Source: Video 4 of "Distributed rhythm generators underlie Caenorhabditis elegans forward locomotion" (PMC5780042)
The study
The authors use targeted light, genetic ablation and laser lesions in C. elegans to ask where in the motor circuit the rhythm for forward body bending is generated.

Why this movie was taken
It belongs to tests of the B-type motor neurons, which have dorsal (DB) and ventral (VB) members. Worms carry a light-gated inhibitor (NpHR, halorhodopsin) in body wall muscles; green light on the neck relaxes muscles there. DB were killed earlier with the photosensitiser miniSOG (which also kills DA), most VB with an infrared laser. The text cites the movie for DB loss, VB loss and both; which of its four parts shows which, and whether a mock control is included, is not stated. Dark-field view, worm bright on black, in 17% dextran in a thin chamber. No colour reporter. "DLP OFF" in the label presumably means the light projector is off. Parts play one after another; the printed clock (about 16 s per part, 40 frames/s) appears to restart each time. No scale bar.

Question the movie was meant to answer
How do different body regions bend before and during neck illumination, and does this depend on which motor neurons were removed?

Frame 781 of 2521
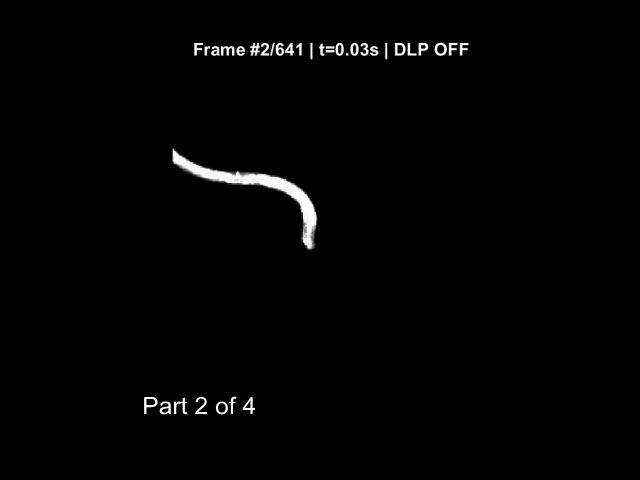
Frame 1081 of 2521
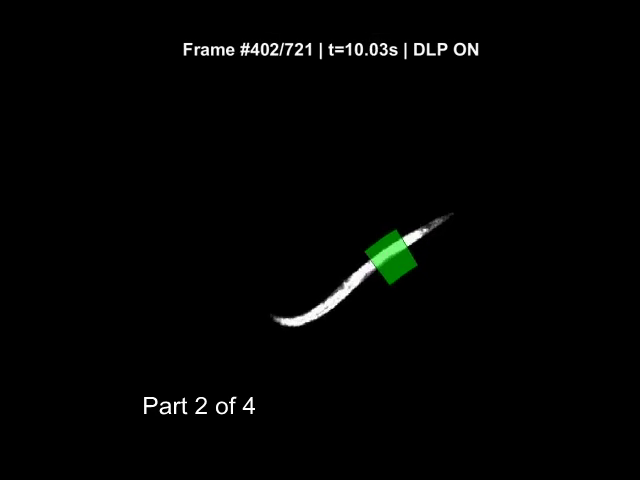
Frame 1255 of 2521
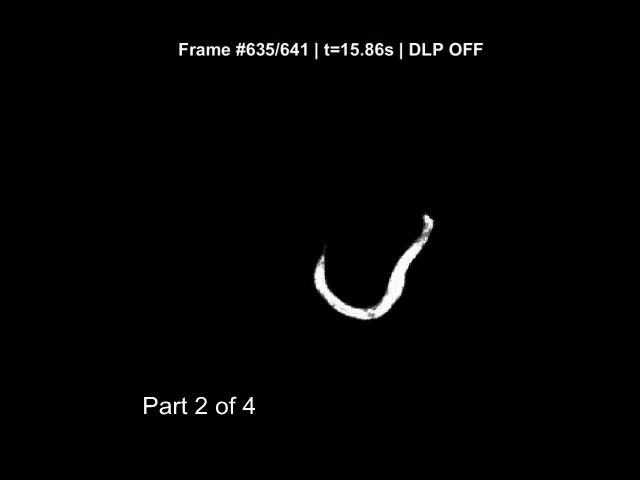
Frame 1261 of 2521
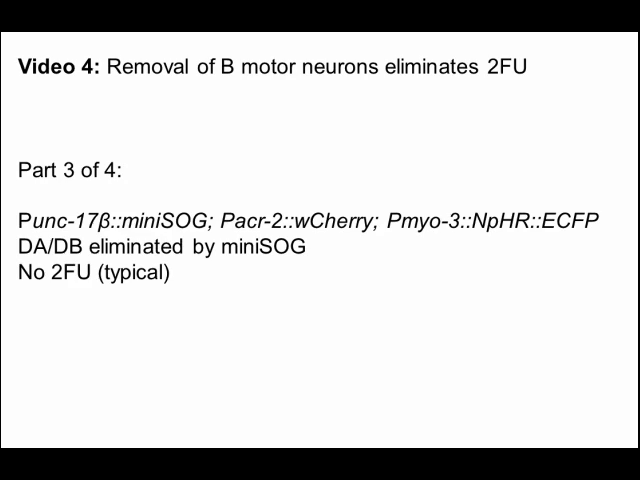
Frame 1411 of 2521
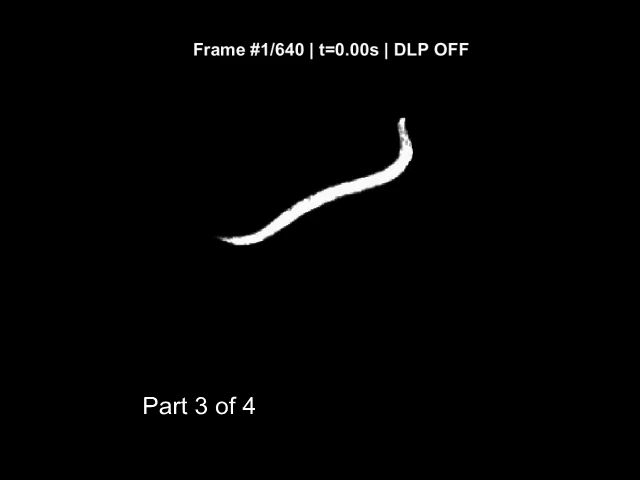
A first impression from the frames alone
Without DA/DB, the rear body bends more strongly with the neck relaxed than during crawling, ending in a held hairpin. Before light this worm's bends faded to about a quarter of their anterior depth by the rear. With the neck lit and nearly straight, mid-body muscle builds a tight hairpin (12.85 s, frame 1166) that keeps deepening while the head unbends and holds until about 0.4 s after light off. So weak rear bending before light cannot be explained only by muscle or motor output too feeble to bend. Relaxing the neck may remove a signal that normally cuts each posterior bend short, such as proprioceptive input from an opposite neck bend, so a local bend runs on until a slow switch. This would be prolonged posterior drive with failed termination, rather than loss of drive. It is one bend in one worm chosen as rare, and surviving DB cells are possible.

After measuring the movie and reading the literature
Deep dorsal bend without the usual dorsal neurons
In one of two worms that should have lost their two main sets of dorsal motor neurons, one bend made while the neck was relaxed grew slowly into a very deep hairpin, apparently towards the dorsal side, and let go about 0.3 to 0.6 s after the light went off.

First the limits: this is one bend, in 1 of 2 DA/DB-killed worms shown, in a trial the authors label rare. Muscle activity and the survival of AS or a few DB cells cannot be tested here.

Worms without DA and DB lack their main dorsal excitation and curl ventrally at the tail. Before light this worm does so: curvature averages +5.0 at coordinate 90, with small oscillation at mid-body. With the neck relaxed, the last mid-body swing crosses to the other side and deepens to -13.9, a turn of 184 degrees, against -1.2 to +4.0 before light. It opens 0.3-0.6 s after the light goes off. It grows no faster than ordinary bends, so it is prolonged. Contact and tracking do not explain it.

The bend is probably dorsal. A mid-body notch, read as the vulva, is on the tail-coil side in 23 and 25 of 25 dark frames, and control windows lack it. So the mid-body can still bend deeply to the side that should have lost A and B drive, if the bend is active. AS neurons are a candidate, because they excite dorsal muscle; residual DB is equally open.

Did the mid-body just copy a slowed head? Up to the hairpin it followed the head (r 0.85). A follower fitted there predicts -0.6 to -1.8 from head coordinates 8-15, and an earlier 2.17 s head bend gave just -1.4. But from coordinate 30, in the lit band, it predicts 54-64% of the depth. Neck-carried drive therefore remains possible.

Did relaxing the neck remove a stop signal? The release after light-off fits, once. Against it: four of five lit half-cycles did not run away; Part 3 and four intact neck-lit worms show no such bend; and the deep swing in Part 4 collapsed from +11.7 to +2.6 while the light was still on. This mechanism is not established.

Part 4's swing, and held bands in VB-killed, VB8/VB9/DB6-killed and A/C-killed worms, suggest that held postures occur in several damaged circuits; I did not count how often.

The authors plot this trial in Fig. 5A, clipped at +/-5, and I found no discussion of it in the passages read. The nearest other paper opened, on AS neurons (PMC6173582), leaves as new only this case: a deep, held, probably dorsal bend without visible DA/DB. The test needed is side-resolved muscle calcium with AS silenced, over all DA/DB-killed trials.

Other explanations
1. Loss of a neck-derived stop signal (first reader). For: 1 of 1 hairpins released 0.3-0.6 s after light-off. Against: four of five lit half-cycles did not run away; 0 of 1 other DA/DB-killed worm, 0 of 4 intact neck-lit worms; the deep bend in Part 4 had already fallen from +11.7 to +2.6 by 2446-2456 while the light was still on, so release there did not need the neck back. Probability 0.12.
2. Slow following of a slowed head or front neck. For: lagged r 0.85 before the hairpin, above all circular shifts; 54-64% of depth predicted from coordinate 30. Against: from the head proper only about 4-13% predicted; no hairpin after the earlier 2.17 s head bend. In Part 3 head and mid-body were not correlated above shifts (fraction 0.45) and in Part 4 not clearly (0.15). Probability 0.25.
3. Passive buckling or folding. For: brief backward neck slip at 1166-1176. Against: no contact; holds about 0.7 s; tail counter-bend strengthens from +5.6 to +12.5. Muscle activity not imaged. Probability 0.08.
4. Reversal or omega-like turn. Against: DA killed; mean neck speed -0.015 lengths/s, no sustained backing. Probability 0.04.
5. Tracking or display artefact. Against: visible by eye and plotted by the authors. Below 0.01.

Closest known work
PMC5780042 (source; opened, passages and figures): plots this trial, clipped; what is left is the true depth, slow growth, likely dorsal side and release time.
PMC6173582 (opened, passages): nearest for mechanism. Depolarising AS excites dorsal and inhibits ventral muscle, deepens bends and gives a dorsal bias; AS ablation increases bending angles. Same: dorsal drive other than DA/DB. Differs: in the passages read no AS test after DA/DB loss with a relaxed neck. Its finding that AS ablation also increases bending angles means a deep bend does not by itself point to AS.
PMC8560089 (opened, passages): rhythm model in which a proprioceptive threshold switches the active side. Same: bend termination by threshold. Differs: brief muscle inhibition in worms with intact motor neurons; no held posterior hairpin in the passages read.
Wen et al. 2012: not opened; known only through the source paper's account of posterior regions adopting the curvature ahead.

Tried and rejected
Following of the head as the whole explanation: rejected for head coordinates 8-15, only partly for 22-30. Backward motion and self-contact: no support. General rise of rear depth under neck light: not seen in Parts 1 and 3 or in Video 2; turn in Video 2 part 1 reached 147 deg lit against 131 before. First notch test mixed lit and dark frames and was contaminated by the light-band edge; repeated on dark frames with control windows. Video 6 centrelines: unreliable, not used.

